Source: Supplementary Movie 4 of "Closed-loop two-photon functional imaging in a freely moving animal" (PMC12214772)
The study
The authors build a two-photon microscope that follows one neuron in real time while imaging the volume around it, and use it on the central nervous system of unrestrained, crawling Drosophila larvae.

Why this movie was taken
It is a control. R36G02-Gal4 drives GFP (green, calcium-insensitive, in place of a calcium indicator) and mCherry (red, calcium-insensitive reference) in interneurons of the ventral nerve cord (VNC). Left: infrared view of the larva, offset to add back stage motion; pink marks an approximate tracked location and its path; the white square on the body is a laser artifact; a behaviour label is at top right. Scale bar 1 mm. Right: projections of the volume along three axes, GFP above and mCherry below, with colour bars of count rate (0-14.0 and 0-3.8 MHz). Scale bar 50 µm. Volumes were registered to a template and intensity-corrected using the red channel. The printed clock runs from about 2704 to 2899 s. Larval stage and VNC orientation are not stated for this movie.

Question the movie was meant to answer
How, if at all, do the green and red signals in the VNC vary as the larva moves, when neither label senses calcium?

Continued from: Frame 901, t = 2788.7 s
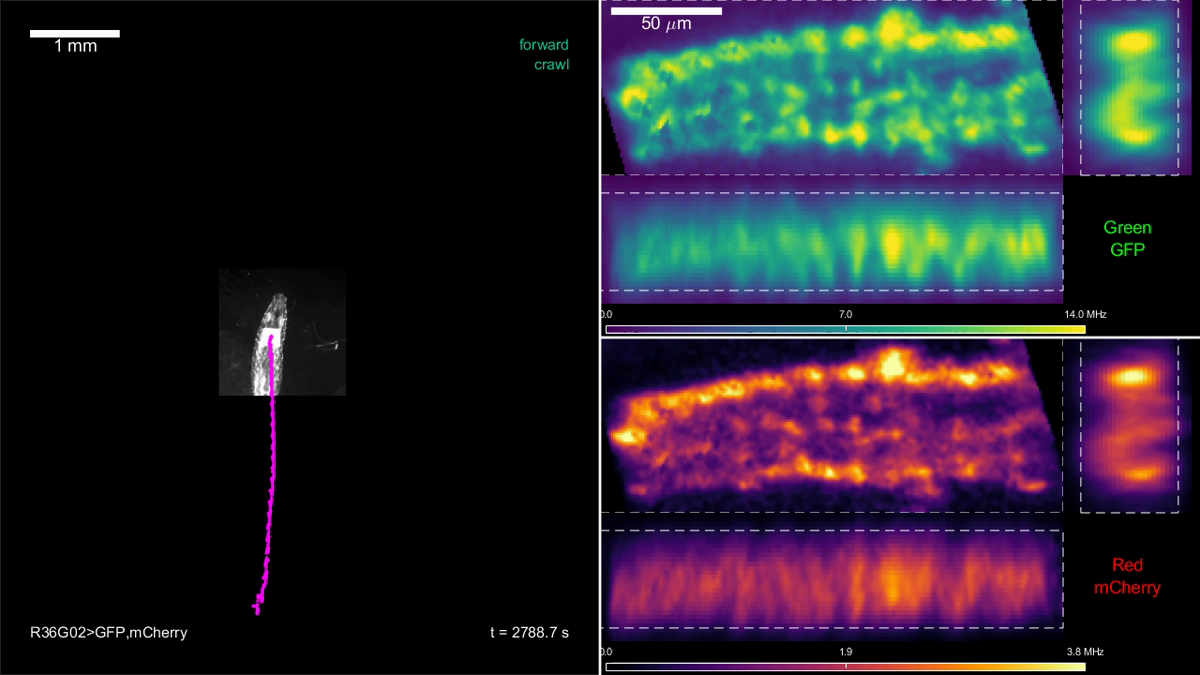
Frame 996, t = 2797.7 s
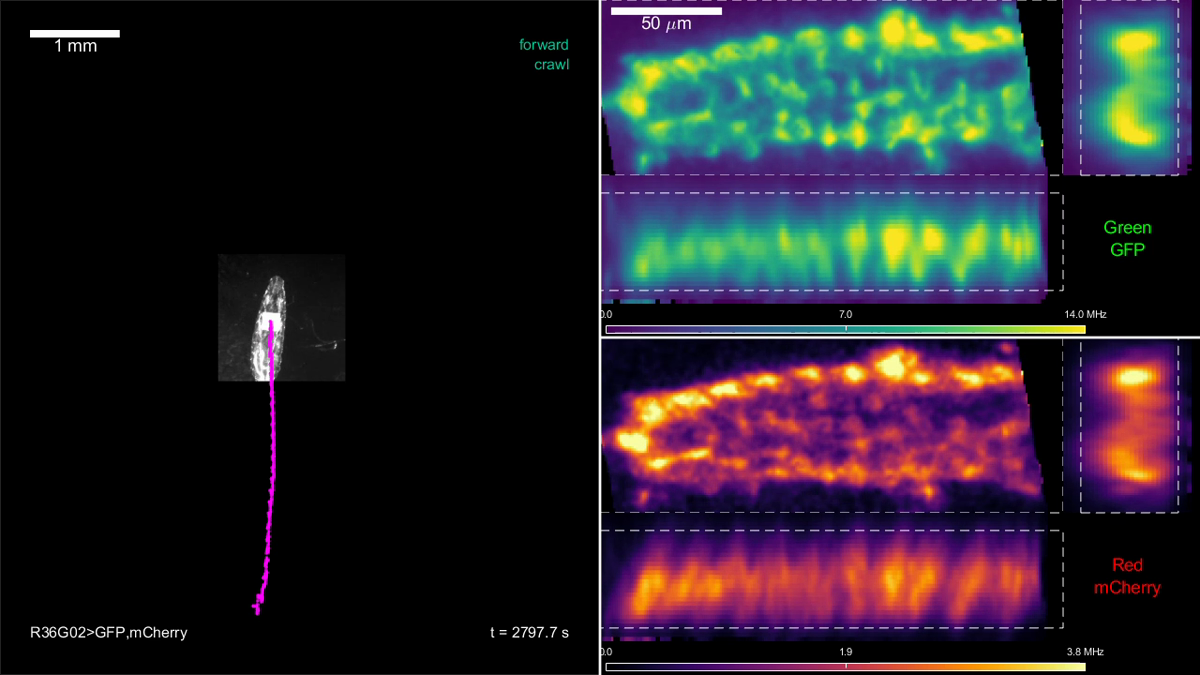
The larva crawls slowly and in discrete steps, about 0.17 mm in 9 s, and its cord goes through distortion, recovery and step twice. The posterior neurons are already restored in GFP and mCherry by 2789.8 s, while clusters ahead of the landmark are still disturbed; the tracked region then advances by roughly 0.1 mm. The larva nearly stalls until 2796.2 s. At 2794.7 s, during that stall, the tail end turns grainy and its inner streak weakens; the distortion peaks at 2795.0 s, as deep as the last one. The tail recovers by 2796.2 s, the front by 2796.9 s, and a similar step follows by 2797.7 s.

The two distortions are about 6 s apart, which fits slower strides rather than a fixed rhythm. Each still takes only about 1 s at the tail, so it is the pause between strides that has lengthened, not the disturbance itself.

The scanned edge slides several micrometres tailward after each step, while restored neurons stay sharp, so registration handles this shift. From distortion to recovery, posterior mCherry rises more than GFP, so simple division by mCherry could invent a posterior drop during recovery.

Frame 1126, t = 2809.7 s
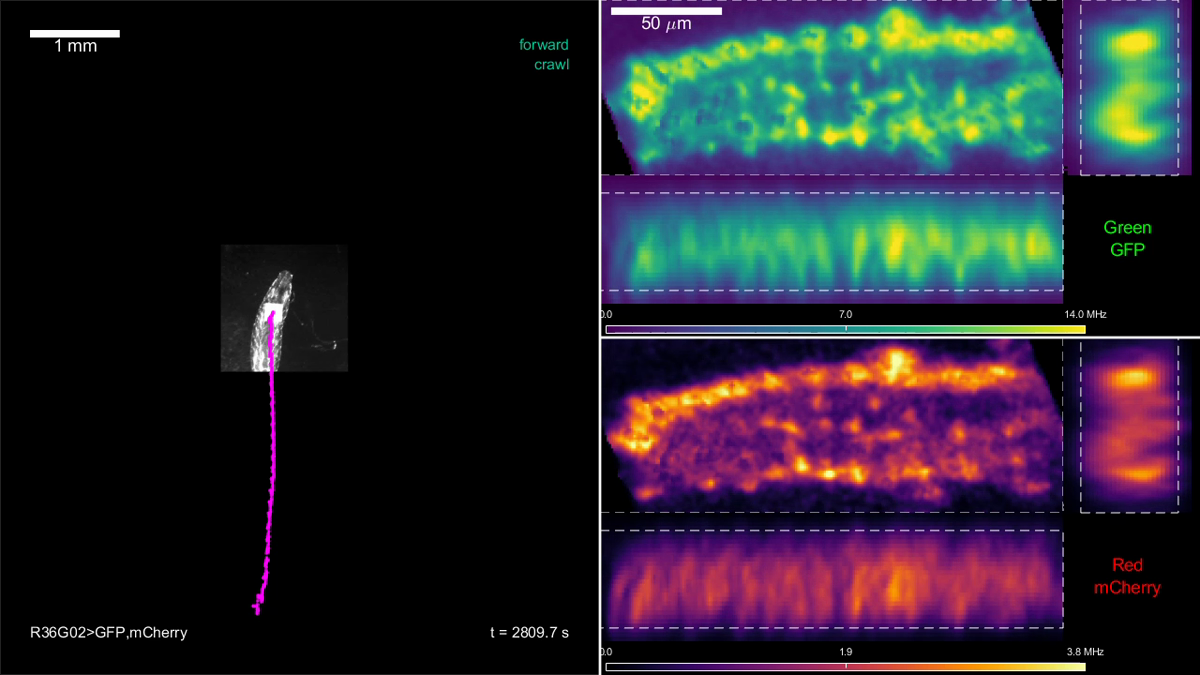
The larva nearly stops, bends its head to one side and takes one small step, advancing about 0.1 mm in 12 s. It is stalled at about 2801.5 s when the posterior labelled neurons turn grainy in GFP and mCherry and the inner streak fades. The tail pattern is back by 2802.2 s, but the front of the imaged cord is then at its most disturbed. A step of roughly 0.07 mm follows between about 2804 and 2806 s. The distortion returns at 2809.7 s, about 8 s later, so the sequence persists as the strides slow.

The head bends sharply between about 2803 and 2804.5 s, and the crawl label is absent from about 2802.6 s until after it straightens. Through the bend the tail stays close to its resting pattern, but clusters ahead of the landmark do not return until about 2805 s, about 3 s after their worst moment, instead of the usual 1 s or so. Steering therefore probably holds the front of the cord, nearest the bending body, out of its resting shape. The scanned edge also ends up more tilted, as though the cord had turned with the curving front body.

The landmark cluster dims slightly in mCherry, by up to about a tenth, while its GFP holds up better, so correction by mCherry could create small false changes even there.

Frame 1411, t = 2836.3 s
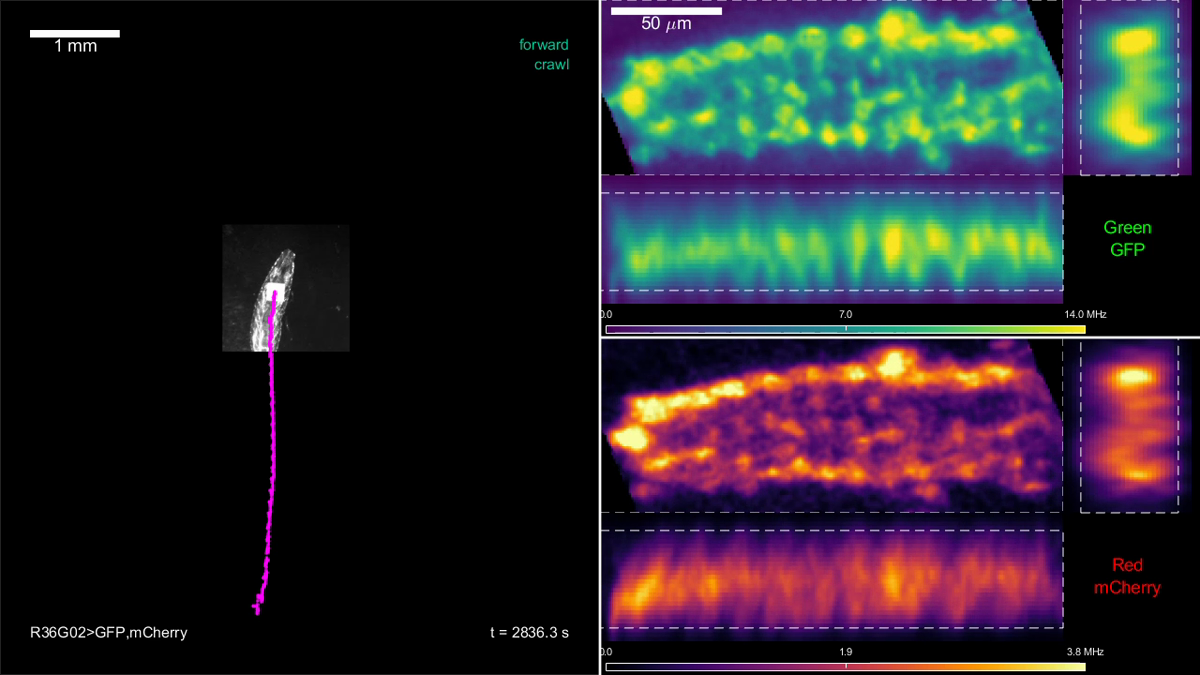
The larva has almost stopped travelling, advancing its tracked region only about 0.2 mm in 27 s, yet it still makes slow strides and its cord is fully distorted with each. The tail end recovers from its 2809.7 s distortion by about 2811 s and a small step follows. Further distortions come at 2817.6 and 2825.3 s, about 8 s apart, each losing roughly half of the inner streak's mCherry and about a quarter of its GFP, and each followed within a few seconds by an advance of about 0.08 mm. After that the labelled neurons hold their resting pattern to 2836.3 s.

These slow strides open in two stages: the streak softens and holds for about 1–2 s, as at 2815.6–2816.8 and 2823.5–2824.3 s with the tip still bright, then collapses within about half a second as the tip dims too. This suggests a graded bend or tilt at the tail, perhaps a posterior contraction that is prepared and then released, though the contraction is not visible.

Distortion is therefore as deep in slow strides as in brisk ones; it is merely rarer. Posterior mCherry falls and recovers more than GFP each time, so dividing by mCherry could still invent a posterior rise and then a drop.

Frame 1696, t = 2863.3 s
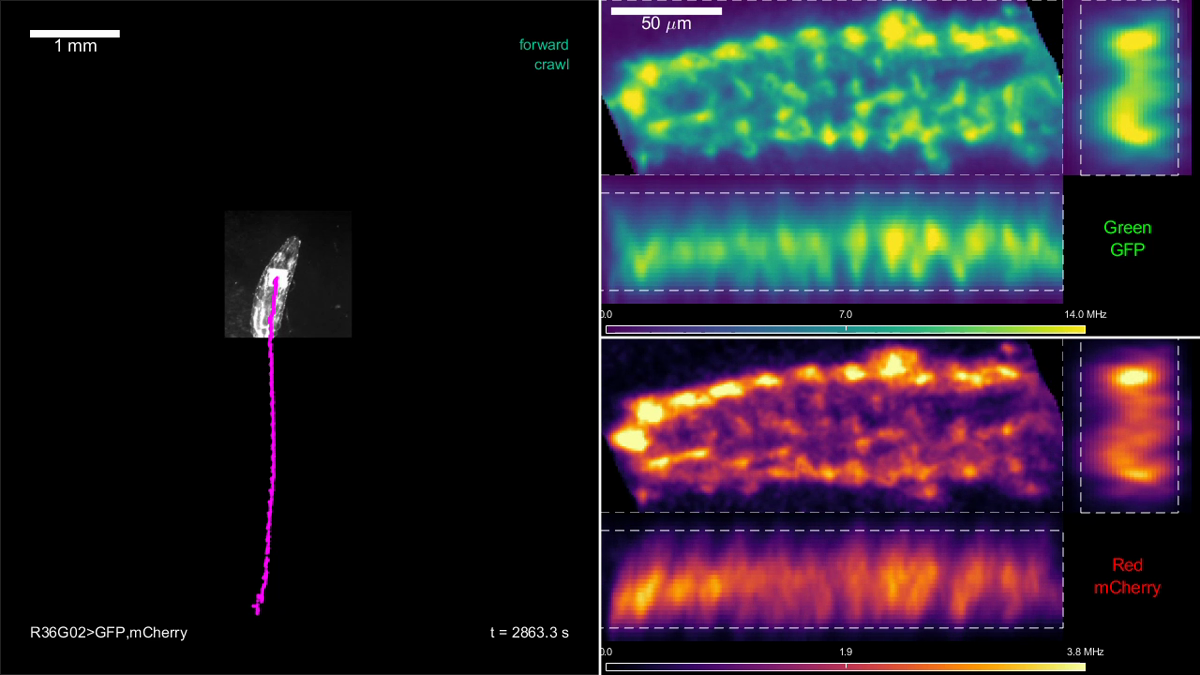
The larva barely travels, advancing its tracked region by about 0.15 mm in 27 s although it is still labelled as crawling, and its labelled neurons stay close to their resting pattern except for two weak distortions about 10 s apart. At 2838.9 s the inner streak beside the tail tip weakens slightly, by about 15% in mCherry, and at 2848.7 s by about a quarter; both recover within a second or two, with clusters ahead of the landmark disturbed about a second after the tail. Only small advances, of about 0.05 mm each, follow. These look like weak strides, the cord being displaced in the same tail-first order but less far.

Between and after them the stretch works as an internal baseline: with little body movement, both calcium-blind signals stay nearly constant, which supports movement, rather than bleaching or changing protein levels, as the source of the larger swings. The scanned edge still shifts by several micrometres while the clusters stay sharp, so slow drift is well tolerated.

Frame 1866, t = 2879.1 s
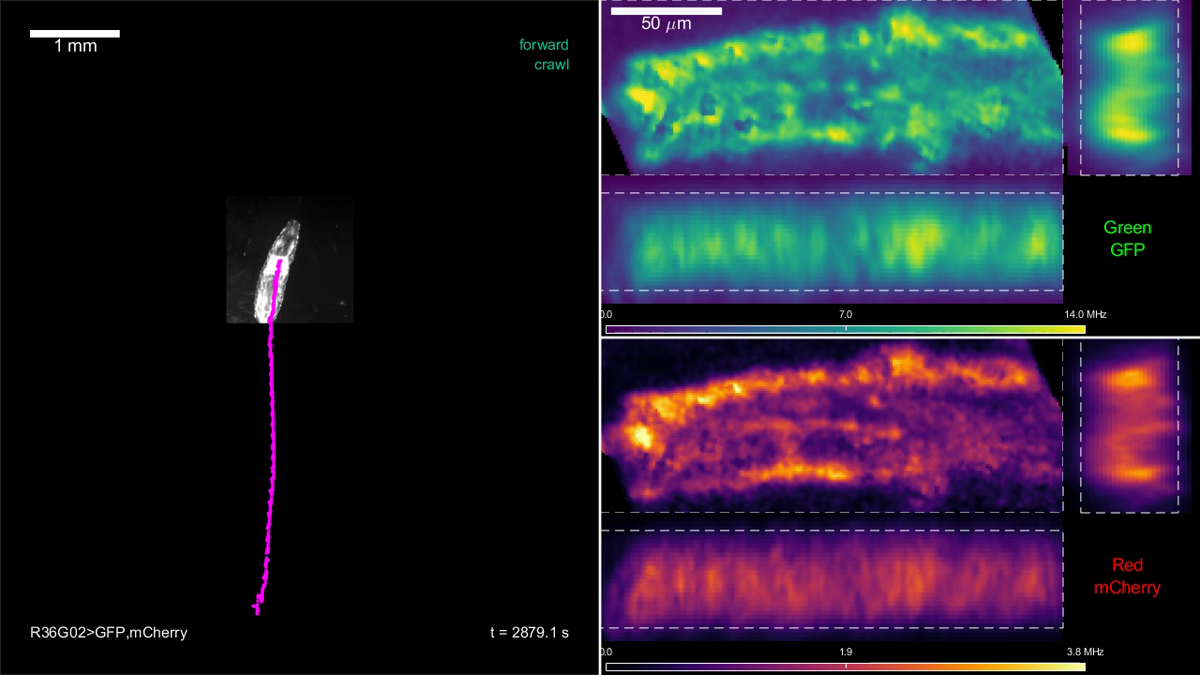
The larva resumes slow stepping after its quiet spell, advancing its tracked region about 0.2 mm in 16 s, and its cord is deformed with increasing frequency. A slight softening at 2867.4 s is followed by a strong, slow distortion at 2869.7–2870.4 s, when the inner streak loses nearly half its mCherry; the tail is back by 2871.2 s, the front by about 2872 s, and a small step follows. Another strong distortion comes at 2875.3 s, and at 2876.5 s the pattern is nearly at rest again as a step of about 0.1 mm begins. By 2879.1 s the streak is gone once more, the tail tip has shrunk, and the mid-cord row opposite the landmark forms a lengthwise band in both GFP and mCherry, as expected if a new stride has begun. Spacing shortens from about 5 s to 4 s.

This time the landmark dims and clusters ahead of it dissolve into haze. The uncorrected recording shows the same haze at the front, so the loss was in the scan itself and not made by registration; the whole cord probably moved or tilted during scanning. The landmark's mCherry falls more than its GFP, so dividing by mCherry could produce a false activity rise there.

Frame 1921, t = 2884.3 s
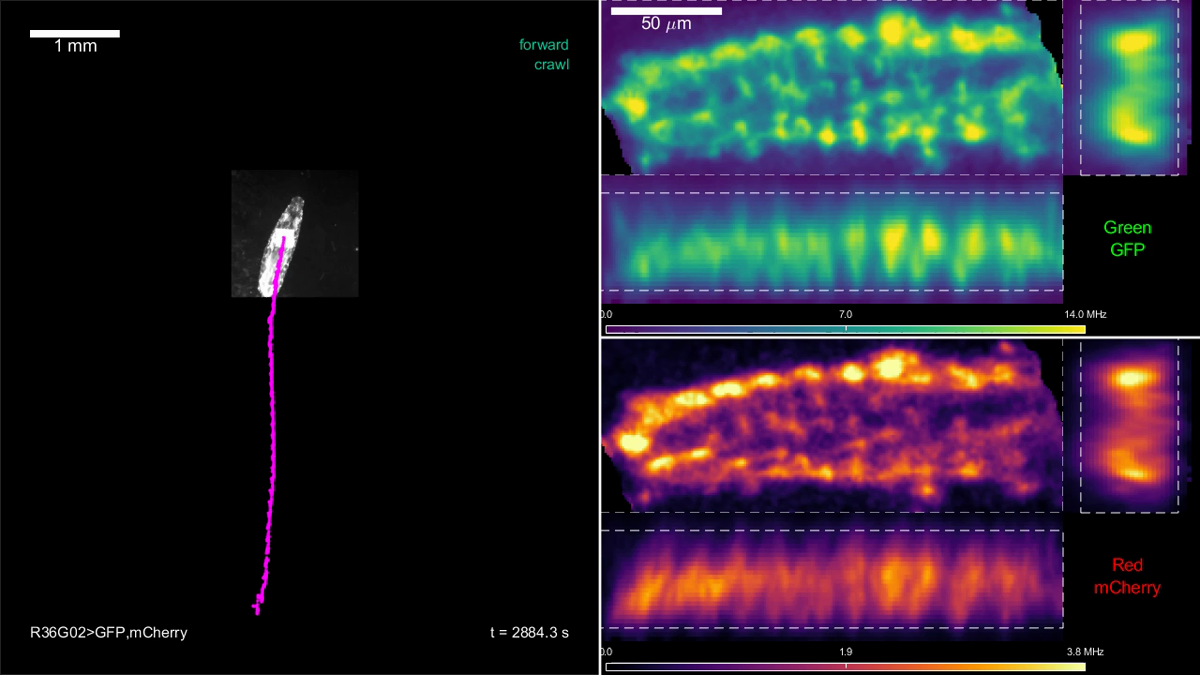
The larva is striding briskly again, advancing its tracked region about 0.26 mm in 5 s, near its early pace, and its cord goes through two distortion cycles. From the first, tail and landmark recover together, largely by 2879.8 s and fully by 2880.2 s, while a step of about 0.11 mm runs from about 2879.8 to 2880.6 s. The larva then stalls. The tail pattern collapses at 2882.1 s, the landmark and the clusters ahead of it at 2882.5 s, and streak and forward motion return by 2883.2–2883.6 s.

The distortions are about 3.4 s apart, shorter than the earlier 4–10 s, so their spacing follows stride rate. With brisk strides recovery overlaps the step instead of clearly preceding it, because the tail-to-head disturbance now occupies most of the pause.

The scanned edge is straight at 2879.1 s but ragged at 2884.3 s, when neurons are sharp. Registration is probably warping the moving cord back into place successfully now, but could not during the fastest phase. GFP and mCherry both rebound, with tail mCherry gaining more, so the cycle needs no calcium.

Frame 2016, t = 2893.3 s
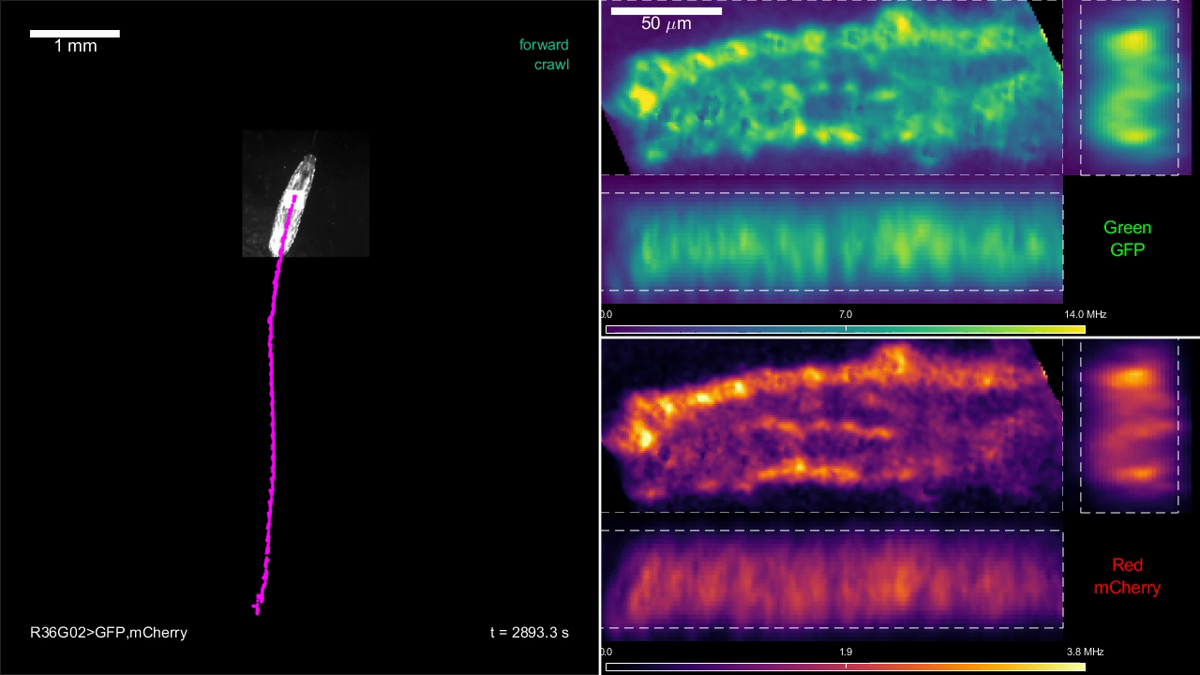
The larva crawls briskly again, advancing its tracked region about 0.47 mm in 9 s in three strides of about 0.15–0.17 mm, and its cord deforms in each pause and recovers with each advance. The inner tail streak is lost at about 2885.5 s while the larva is stalled and is back by 2887.3 s after a step. It is lost again at 2888.1–2888.5 s and at 2890.7 s, each time recovering within about a second as the larva advances, and is sharp by 2891.8 s. By 2893.3 s progress has stopped and the streak is gone once more. Spacings of about 2.3–3 s match the stride rate.

In the last distortion, two lengthwise mid-cord bands stand out more clearly in mCherry than in GFP, and the landmark dims in both. End-on, mCherry breaks into a zigzag, so the cord probably swayed sideways while successive depths were scanned; in the uncorrected recording the tail end swings sideways by several micrometres with each stride. Neither protein senses calcium, so these labelled neurons need not be active to produce this repeating, wave-like pattern.

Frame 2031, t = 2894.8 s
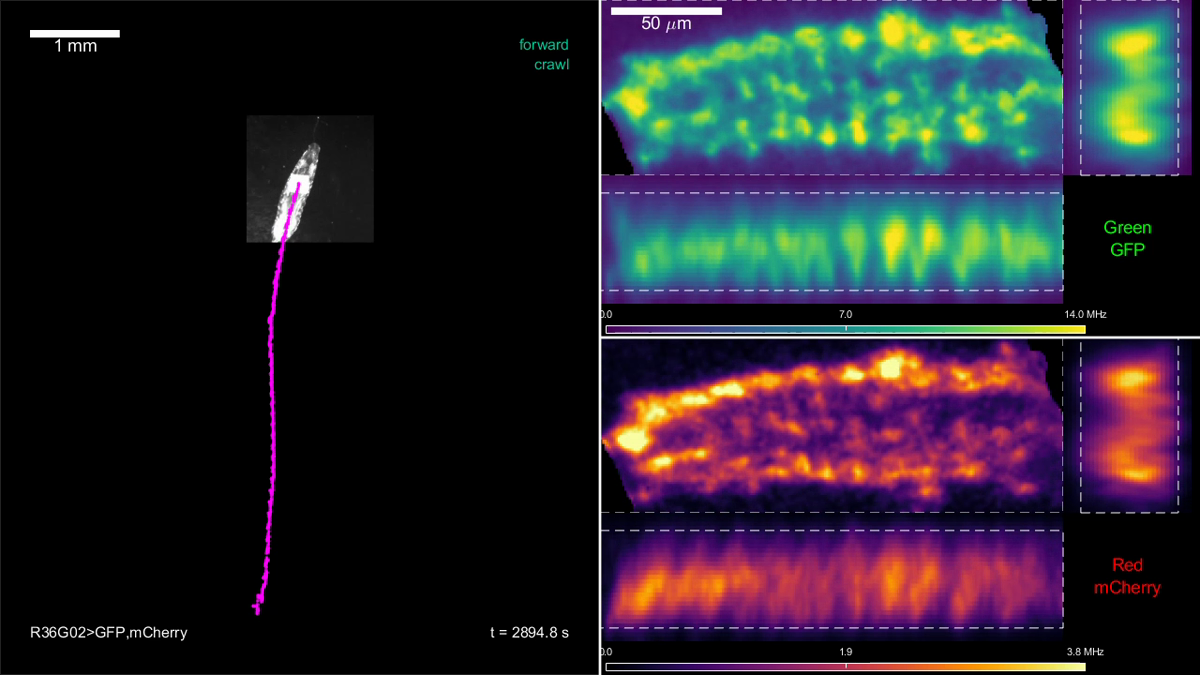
The larva leaves its pause and steps forward about 0.15 mm, and its cord recovers in stages. The two mid-cord bands fade mostly by 2893.7 s, when the tracked region has barely begun to move. Most of the step follows between 2893.7 and 2894.5 s, and by 2894.1 s the landmark is compact and the inner tail streak has returned. Recovery thus begins before the step and finishes during it, at least for this stride.

In GFP, the row opposite the landmark now resolves into separate segmental clusters, so the bands were probably these clusters merged by motion or tilt of the cord. The scanned edge turns from straight to ragged as they sharpen, suggesting that fine warping succeeds again once motion slows; part of the "deformed posture" may therefore be uncorrected motion.

The inner streak nearly doubles in mCherry but gains only about 20% in GFP, and the tail tip gains about 30% against 17%, so dividing by mCherry would again invent a posterior drop.

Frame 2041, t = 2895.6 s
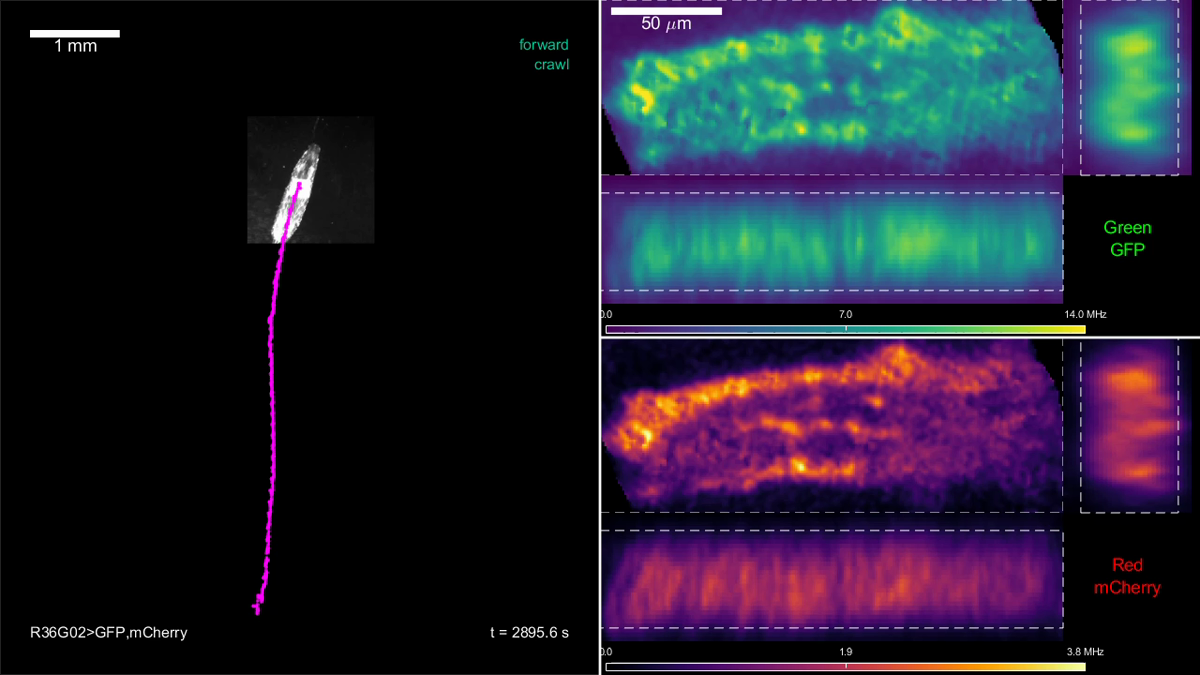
The larva pauses, its tracked region moving by no more than a few hundredths of a millimetre, while its cord enters the next distortion, most strongly at the tail end first. By 2895.2 s the posterior labelled neurons are grainy, the inner streak has faded and the tail tip has shrunk in mCherry, while the landmark cluster is still compact and bright. By 2895.6 s the landmark dims in both proteins, clusters ahead of it dissolve into haze, and the two mid-cord bands return, clearest in mCherry.

This order fits a stride that displaces the tail first and then the whole cord, though the body contraction itself is not visible. It comes 2.3 s after the last distortion, the same spacing as in the first brisk strides of the movie.

In the uncorrected recording the cord keeps its beads at this moment, so part of the haze here is probably added when the rapidly changing cord is warped to the template. The spread of dimming resembles a forward wave of activity, yet calcium cannot drive it. Tail mCherry falls more than GFP, so dividing by mCherry could invent a posterior rise at stride onset.

